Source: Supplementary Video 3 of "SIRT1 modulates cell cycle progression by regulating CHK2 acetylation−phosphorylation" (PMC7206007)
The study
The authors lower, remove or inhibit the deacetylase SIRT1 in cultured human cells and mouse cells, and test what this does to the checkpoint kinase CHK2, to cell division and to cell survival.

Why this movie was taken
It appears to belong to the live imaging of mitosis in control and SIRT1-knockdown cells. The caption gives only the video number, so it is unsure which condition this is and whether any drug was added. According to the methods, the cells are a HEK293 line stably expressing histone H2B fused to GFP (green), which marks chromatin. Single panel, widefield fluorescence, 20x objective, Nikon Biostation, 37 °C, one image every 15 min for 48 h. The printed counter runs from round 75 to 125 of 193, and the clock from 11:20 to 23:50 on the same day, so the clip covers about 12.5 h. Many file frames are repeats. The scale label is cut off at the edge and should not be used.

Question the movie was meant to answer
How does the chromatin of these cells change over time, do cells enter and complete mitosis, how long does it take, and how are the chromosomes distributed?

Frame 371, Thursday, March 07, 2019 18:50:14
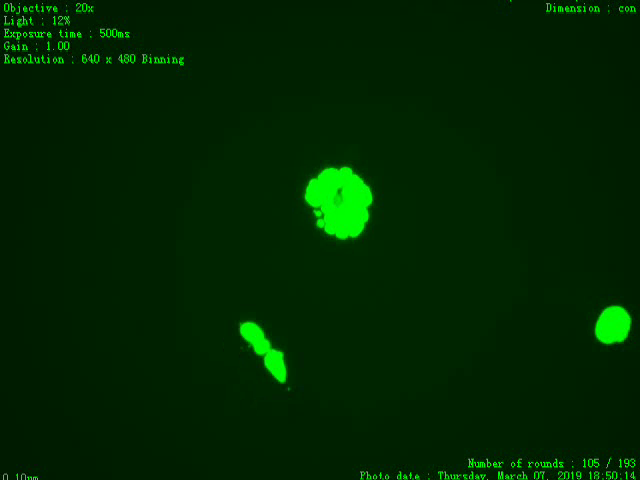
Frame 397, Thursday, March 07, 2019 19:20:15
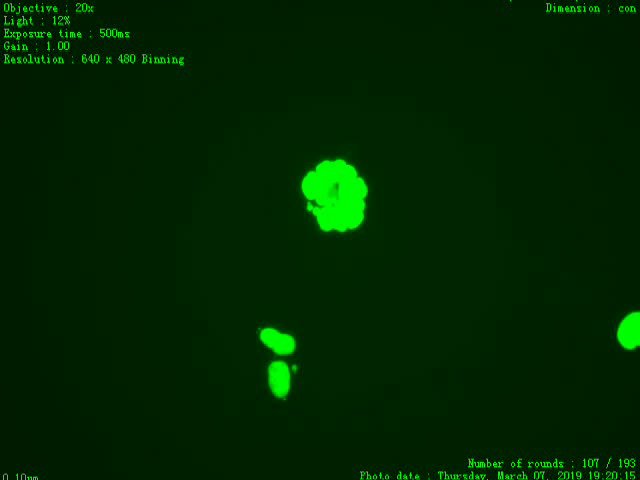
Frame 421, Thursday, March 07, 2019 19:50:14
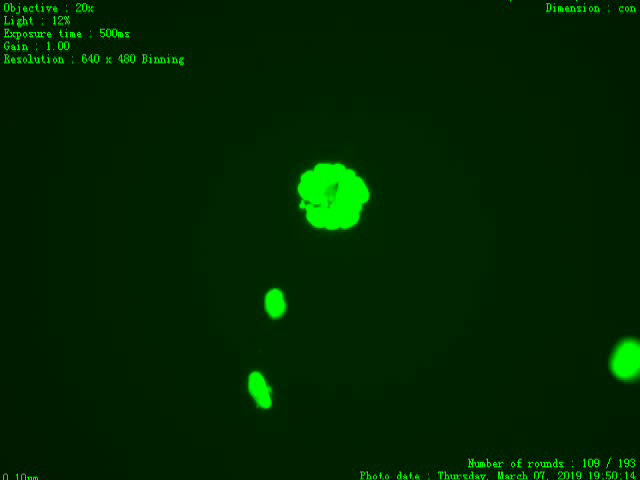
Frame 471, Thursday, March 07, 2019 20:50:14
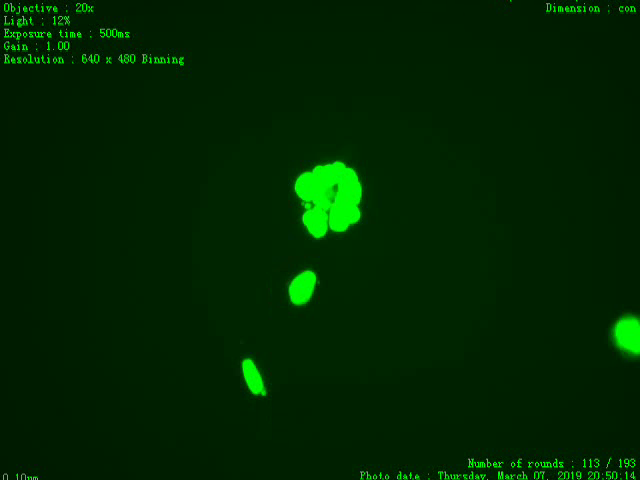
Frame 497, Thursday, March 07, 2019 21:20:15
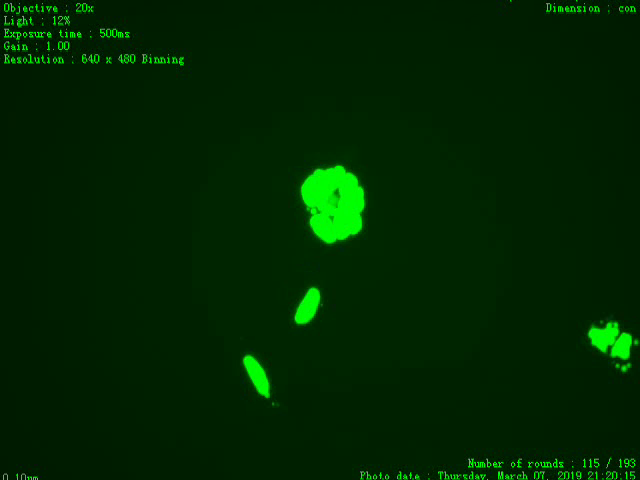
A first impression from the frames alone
A smooth nucleus with no visible micronuclei yields two products that both carry many small chromatin bodies. Seen: the third nucleus stays single and smooth-edged for about eight hours, with no clear satellite body. After the blurred rounded phase (19:50-20:50), small pieces surround the main masses at 21:20, and clusters accompany both products at 23:20-23:50. Inference: much of the visible error probably arose in this mitosis rather than from pre-existing micronuclei. Pieces in both products suggest a global failure such as poor congression, premature loss of cohesion or multipolarity, rather than one lagging chromosome. Latent damage or unreplicated DNA inherited from interphase would not show with H2B, and saturation may hide small buds.

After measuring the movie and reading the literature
Smooth nucleus divides and scatters small chromatin pieces
One human cell, whose nucleus looked smooth for more than seven hours, divided badly and left small DNA pieces beside both daughter nuclei; this is a familiar kind of division error, and the movie cannot show what caused it.

What cannot be tested comes first. No metaphase is visible, there is no centromere or damage marker, the nuclei are saturated, no control has matched exposure, and the supplementary panel tied to this movie could not be opened. Cause and mechanism therefore stay open, and everything below concerns one division of one cell.

The observation holds. The third cell has one smooth nucleus in 16 of 16 images from 11:20 to 18:50, without satellites. Artificial bodies at least 3 px from its edge were found 87-100% of the time; at 1 px almost none were (3-8%), so touching buds could be hidden. From 19:50 to 20:50 the cell is blurred, as in rounding, and cut by the frame edge.

At 21:20 there are two main masses and five detached bodies. Along the measured axis, 5 of 5 lie outside the space between the sisters, but a 30 degree error in the axis one way lowers this to 2-4 of 5. The second cell of the clip, also smooth before, shows beads between its sisters instead. At 21:50 the third cell's products have tails pointing at each other. Afterwards the bodies mostly touch the main masses: the automated count is 0 at 22:20 and 22:50, 4 at 23:20, and 2 at 23:50, both near the upper product. Clusters joined to both products remain visible at 23:50.

The interpretation is partly supported. Visible errors became evident in this mitosis and involve more than one body. Poor congression fits the body positions, tangled or damaged DNA fits the tails, and a lasting multipolar division fits poorly because only two products are seen; none of these is shown. Dying-cell debris is less likely, since two products move apart and persist, but no death marker exists.

Videos 1 and 2 show one division each without clear bodies, 0 of 2. The same test there sees bodies 5-8 px from the nucleus (73-100%) but seldom at 3 px (0-40%), so attached clusters could be missed.

The paper reports lagging chromosomes after SIRT1 knockdown and draws them in its model, but no such history was found in the parts read. The screen label here reads "con", which may or may not mean control, so SIRT1 cannot be credited. Elsewhere the phenomenon is established: H2B-GFP HeLa cells form micronuclei just after mitosis from midzone, polar or lateral chromatids and bridges, and micronucleus-free mothers have been scored. This is a real but ordinary example.

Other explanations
1. Inherited damage or under-replicated DNA (fragments plus bridge), about 40% as a contributor; overlaps with the best explanation. For: tails at 21:50; midzone beads in cell 2. Against: bodies of cell 3 are mostly outside the midzone. Untested by H2B.
2. Multipolar division, about 15%. For: left mass heart-shaped and lobed, unequal masses. Against: two main masses, two products.
3. Buds or micronuclei already there, hidden by contact or saturation, about 10%. For: 3-8% detection at 1 px. Against: smooth outline in 16 of 16 images while the nucleus moves and changes shape.
4. Apoptosis, about 10-15%. For: fragmented look at 21:20, lobed products. Against: two products that move apart joined by tails; the upper main mass stays near 960-990 px to 23:50; bodies mostly dimmer than the saturated nuclei. No death marker; later death is not excluded.
5. Codec or focus artefact, below 3%: peaks 118-237 over about 32, in several distinct images.
6. Premature loss of cohesion: untested.
7. Light damage or GFP-H2B overload: 500 ms exposure, saturated; not excluded.

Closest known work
Nearest: PMC2851613 (opened, passages). HeLa H2B-GFP time lapse with low hydroxyurea: most micronuclei appear right after mitosis; detached chromatids also lie nearer the pole or at the side; bridge and detached chromatids can occur in one cell (37% and 63% of 212 events). Same picture; differs in cell line, drug and in having counts. Left as new: only that it is seen in one HEK293 cell of this movie.
PMC6679434 (opened, passages): HeLa mothers without micronuclei still make fragments (9%), kinetochore-positive lagging chromosomes (16%) and bridges (13%); the test the first reader proposed, without SIRT1.
PMC10564908 (opened, passages): SIRT1 inhibition or RNAi in lymphoma cells raises multipolar spindles, bridges and lagging chromosomes; fixed cells.
PMC7502055 (opened, passages): fate of etoposide-induced micronuclei.
PMC6687892 (search abstract only): replication stress, transient multipolar spindles, micronuclei.

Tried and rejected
Codec noise (median of repeated frames). Whole-field focus shift (other cells stay sharp). Failure to detect satellites in the mother (injection test, blind at 1 px). Axis test: 5 of 5 outside falls to 2-4 of 5 with a 30 degree turn one way. Injection in Videos 1 and 2: poor at 3 px. One pass crashed and was rerun. The row printed as 23:50 in a check mixed in 23:20 frames; 23:50 numbers now come from the last image alone. Mitosis duration was not compared: entry cannot be timed.

